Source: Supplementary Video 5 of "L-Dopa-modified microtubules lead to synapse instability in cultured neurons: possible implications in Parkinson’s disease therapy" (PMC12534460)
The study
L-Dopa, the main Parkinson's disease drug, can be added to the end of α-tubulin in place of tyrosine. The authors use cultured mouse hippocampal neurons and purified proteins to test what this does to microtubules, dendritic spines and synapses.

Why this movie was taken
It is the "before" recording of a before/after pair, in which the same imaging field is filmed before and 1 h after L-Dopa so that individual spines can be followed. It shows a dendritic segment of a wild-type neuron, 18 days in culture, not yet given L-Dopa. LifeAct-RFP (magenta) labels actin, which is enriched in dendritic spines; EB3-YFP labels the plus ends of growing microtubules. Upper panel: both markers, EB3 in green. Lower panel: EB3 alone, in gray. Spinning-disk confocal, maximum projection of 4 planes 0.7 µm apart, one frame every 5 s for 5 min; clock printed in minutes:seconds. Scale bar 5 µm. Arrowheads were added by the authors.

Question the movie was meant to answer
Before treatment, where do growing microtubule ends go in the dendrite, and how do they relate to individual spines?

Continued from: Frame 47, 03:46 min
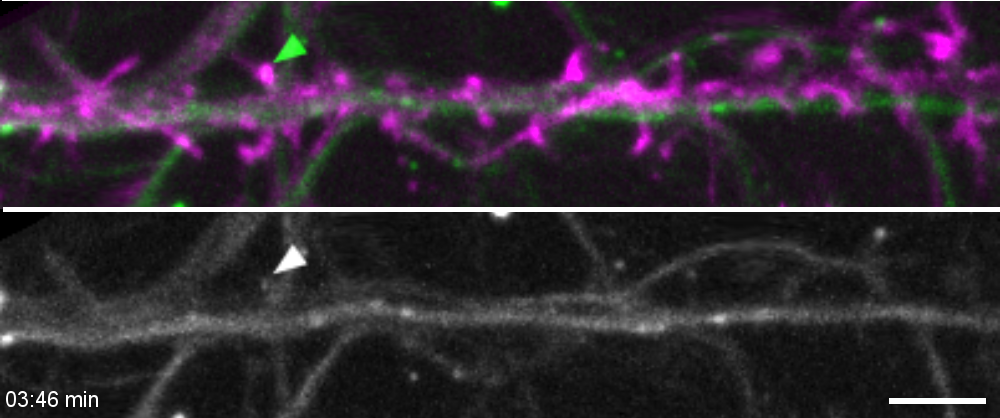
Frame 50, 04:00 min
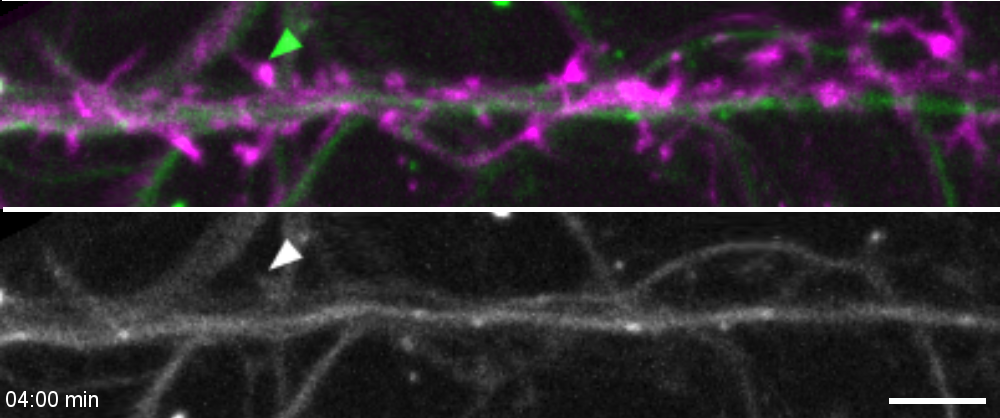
The microtubule in the arrowheaded spine probably remains there, growing slightly deeper or stalling, rather than retracting at once. Faint EB3 stays near the authors' arrowheads, which shift only about 0.4 µm outward between 03:51 and 03:56, and nothing distinct moves back down the neck. This supports the entry, though the signal is close to background and the crossing neurite still overlaps it. The LifeAct-rich head stays bright and rounded with no clear enlargement, so any visit has not visibly remodelled spine actin on this timescale.

Beyond the large actin-rich patch, opposing tips about 2 µm apart overlap at 03:51 and are again about 2 µm apart by 04:00, as expected if they pass each other at roughly 0.15–0.17 µm/s, though identities could be exchanged.

Actin turns over in spines without visible EB3: near the branched end, the hook-shaped protrusion's connection to the shaft thins while its head becomes compact, and the neighbouring protrusion consolidates into a rod.

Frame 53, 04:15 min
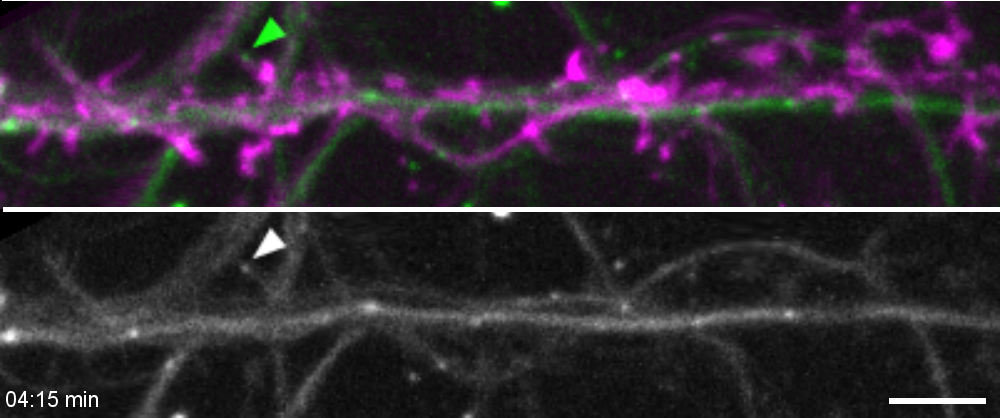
The microtubule tip in the arrowheaded spine has most likely grown through or alongside its head into the thin actin process extending from the tip. EB3 is barely resolved at 04:05, but by 04:10 a discrete spot lies just beyond the LifeAct-rich head, and it advances about 0.4–0.5 µm in the next 5 s (roughly 0.1 µm/s). That run is several times faster than the slow outward creep of the preceding 20 s and weakens the stalling alternative. The thin process has carried LifeAct since the start of the recording but no EB3 line until now, so the tip appears to be growing into a space without an EB3-marked microtubule, although a thin overlapping neurite is not excluded. The head stays compact, so the tip's passage needs no obvious actin collapse or enlargement.

Beneath the large actin-rich patch, another comet passes the spine neck at about 0.13 µm/s and is lost by 04:15 without entering, while an oncoming tip nears at about 0.09 µm/s. Spine entry thus remains the exception.

Across the shaft from the arrowheaded spine, the compact head stretches into a bent rod reconnected to the shaft, and its neighbour elongates. Neither contains visible EB3, so local actin assembly probably drives both.

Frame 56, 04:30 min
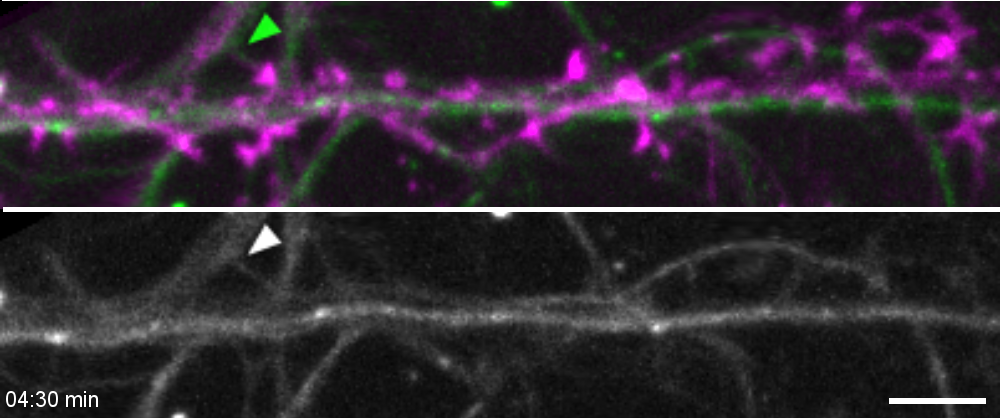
The microtubule linked to the arrowheaded spine has stopped producing a strong comet but has probably left its lattice behind. Its EB3 spot drops by about half by 04:20, probably because growth slowed or ended, although a faint end remains close to the thick branch's brighter background. A faint, continuous EB3 line now runs through the head's position and along the thin process toward that branch. This line was absent from the start of the recording until the comet passed, whereas the neurite crossing beside the spine carries a steady EB3 signal throughout. Weak EB3 binding along a newly grown microtubule explains this better than a neurite that was there all along, although a fine neurite newly filled by a microtubule could look the same. The LifeAct-rich head persists without collapse.

Shaft growth continues both ways. One comet advances from the branched end at about 0.16–0.2 µm/s, while another ahead moves at 0.13 µm/s, then stalls and dims by 04:30. Two others grow toward that end at 0.14–0.17 µm/s; one reaches the base of the spine below the large patch, without EB3 in its head. Beyond that patch, one tip grows steadily away at 0.12 µm/s.

The branched-end actin patch brightens into a band along the shaft, consistent with local assembly or redistribution.

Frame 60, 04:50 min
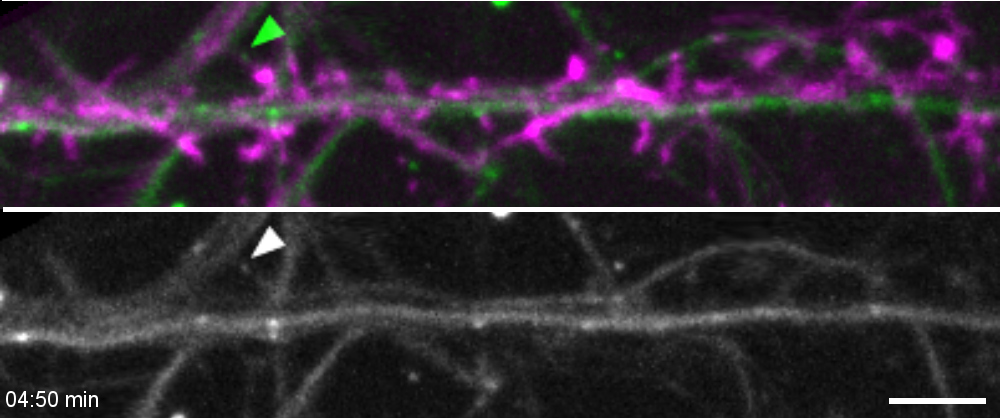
A microtubule in the thin process beyond the arrowheaded spine's head has probably resumed growth: a faint EB3 spot reappears there by 04:45 and moves about 0.3 µm outward in 5 s. It starts about 0.3–0.4 µm nearer the head than the comet last seen clearly at 04:15, so the first microtubule shrank a little and was rescued, or a second tip followed it along the same path. The 04:30 fading was therefore not the end of growth in this process. An overlapping fine neurite remains possible. The LifeAct-rich head stays compact.

Growth elsewhere still follows shafts and neurites. Near the branched end, one tip advances at a steady 0.12 µm/s, while an opposing one slows from about 0.2 to 0.06 µm/s where a neurite crosses. In the thick branch, a tip grows shaftward at 0.11–0.12 µm/s. Another in the bent process reaches the actin-rich bend at about 0.12 µm/s and is bright there, which weakens the idea that the bend promotes arrest.

Across from the arrowheaded spine, the bent actin rod separates into a compact head, while the large patch spreads along the shaft, consistent with local actin redistribution.

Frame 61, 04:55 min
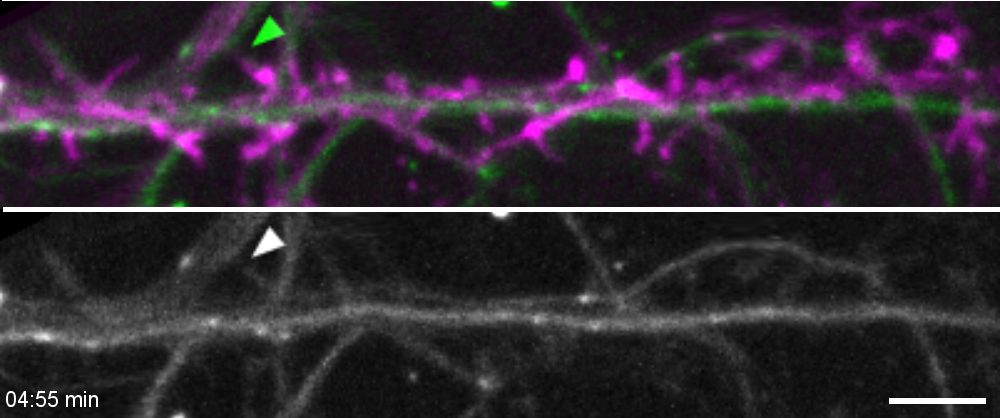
The microtubule tip beyond the arrowheaded spine has stopped growing detectably: its EB3 spot in the thin process is gone within 5 s, so the cap probably dissolved or the tip left the imaged planes. The faint EB3 line left after the first comet's passage is still there, so a microtubule probably remains in the process. LifeAct brightens along the part of the process next to the head, but the process has been LifeAct-positive throughout and its signal was stronger earlier in the recording. This is therefore a fluctuation in an existing actin structure rather than a new extension, and nothing shows that the tip caused it.

Growth elsewhere continues. In the thick branch, the shaftward comet brightens and covers about 0.8 µm in 5 s (0.16 µm/s), somewhat faster than its earlier 0.11–0.12 µm/s. Near the branched end, a tip advances at about 0.1 µm/s toward an opposing comet that appears to have moved on from the neurite crossing, so its slowing there was probably a pause.

EB3 appears at the base of a spine beside the large patch, but not in its head. Across from the arrowheaded spine, the compact actin head becomes a rod reconnected to the shaft again, without visible EB3 inside.

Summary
This dendrite keeps microtubule growth mainly in its shaft while actin continually reshapes the spines. EB3 marks growing plus ends, and LifeAct marks spine heads and actin patches along the shaft. From 00:00 to 04:55, comets advanced at roughly 0.1–0.2 µm/s in both directions, more often away from the branched end, fitting mixed dendritic polarity. Many bouts lasted only a few frames, but growth could be far more persistent: one tip near the branched end was followed for nearly 15 µm in about 90 s (02:17–03:46), and another ran about 10 µm the opposite way (01:23–02:27). Beneath the large actin-rich patch, tips followed one another and repeatedly passed a spine neck (01:03, 02:52, 03:21). A candidate entry there at 01:58 is better read as a passing tip.

Near the branched end, EB3 probably entered one round-headed spine by 03:46. It crept along the head, lay beyond it at 04:10, faded by 04:20, reappeared by 04:45 and was lost at 04:55, leaving a faint EB3 line that was absent before. That head had shrunk before EB3 was visible in it and stayed compact afterwards. Other spines formed, merged or dispersed within seconds to tens of seconds without visible EB3, pointing to local actin turnover.

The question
The movie answers this partly. It shows clearly that, before treatment, growing ends travel mostly along the shaft, in both directions, and along neurites; nearly all pass spine bases without entering (01:03–01:08, 01:38–01:48, 03:16–03:21). It is less clear about entry. The one credible case is the authors' arrowheaded spine. The bright shaft comet at its base at 03:36 did not turn in but grew on along the shaft; the first distinct EB3 spot in the head is at 03:46, reaching a thin process beyond at 04:10–04:15. Where that tip came from is unresolved, the signal is weak, and an overlapping fine neurite remains possible. Projection and 5 s sampling could hide brief entries. Rarity itself is expected: in rat hippocampal neurons about 4% of spines were invaded under control conditions (PMC9337816). One segment gives no reliable frequency and, without the paired recording, says nothing about L-Dopa's effect.

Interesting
The arrowheaded spine's microtubule may have crossed the head into a thin extension (04:10–04:55). This process carried LifeAct throughout, but its EB3 line appeared only after the comet passed and then persisted, unlike the steady EB3 signal of the neurite crossing nearby. A spine filopodium or spinule could thus serve as a microtubule route. Confidence is low to moderate, since the process may be a fine neurite touching the head. A sparse membrane label with super-resolution stacks, or correlative electron microscopy, would decide.

Opposing tips pass through the same shaft stretch, most clearly at 02:02–02:22, when two comets meet, overlap and move apart, one after a brief pause; 01:13–01:18 and 03:51–04:00 look similar. Antiparallel microtubules therefore share the shaft without blocking growth, probably on separate tracks. In other work, dendritic microtubules of like orientation form bundles, and the dynamic, tyrosinated ones mostly point plus-end-out (PMC5746200). I am fairly confident of the passing itself. Faster imaging and laser severing, which exposes new plus ends, would map their polarity.

Spine actin remodels without detectable EB3: two heads fused into a rod by 01:18 that persisted past 01:43, while a neighbouring protrusion dispersed by 01:38 and re-formed by 02:22. Local actin turnover may therefore suffice. I am fairly sure of the shape changes, less of microtubule independence. Low-dose nocodazole, which suppresses plus-end growth, compared with actin inhibitors and a membrane label to exclude focus shifts, would test this.

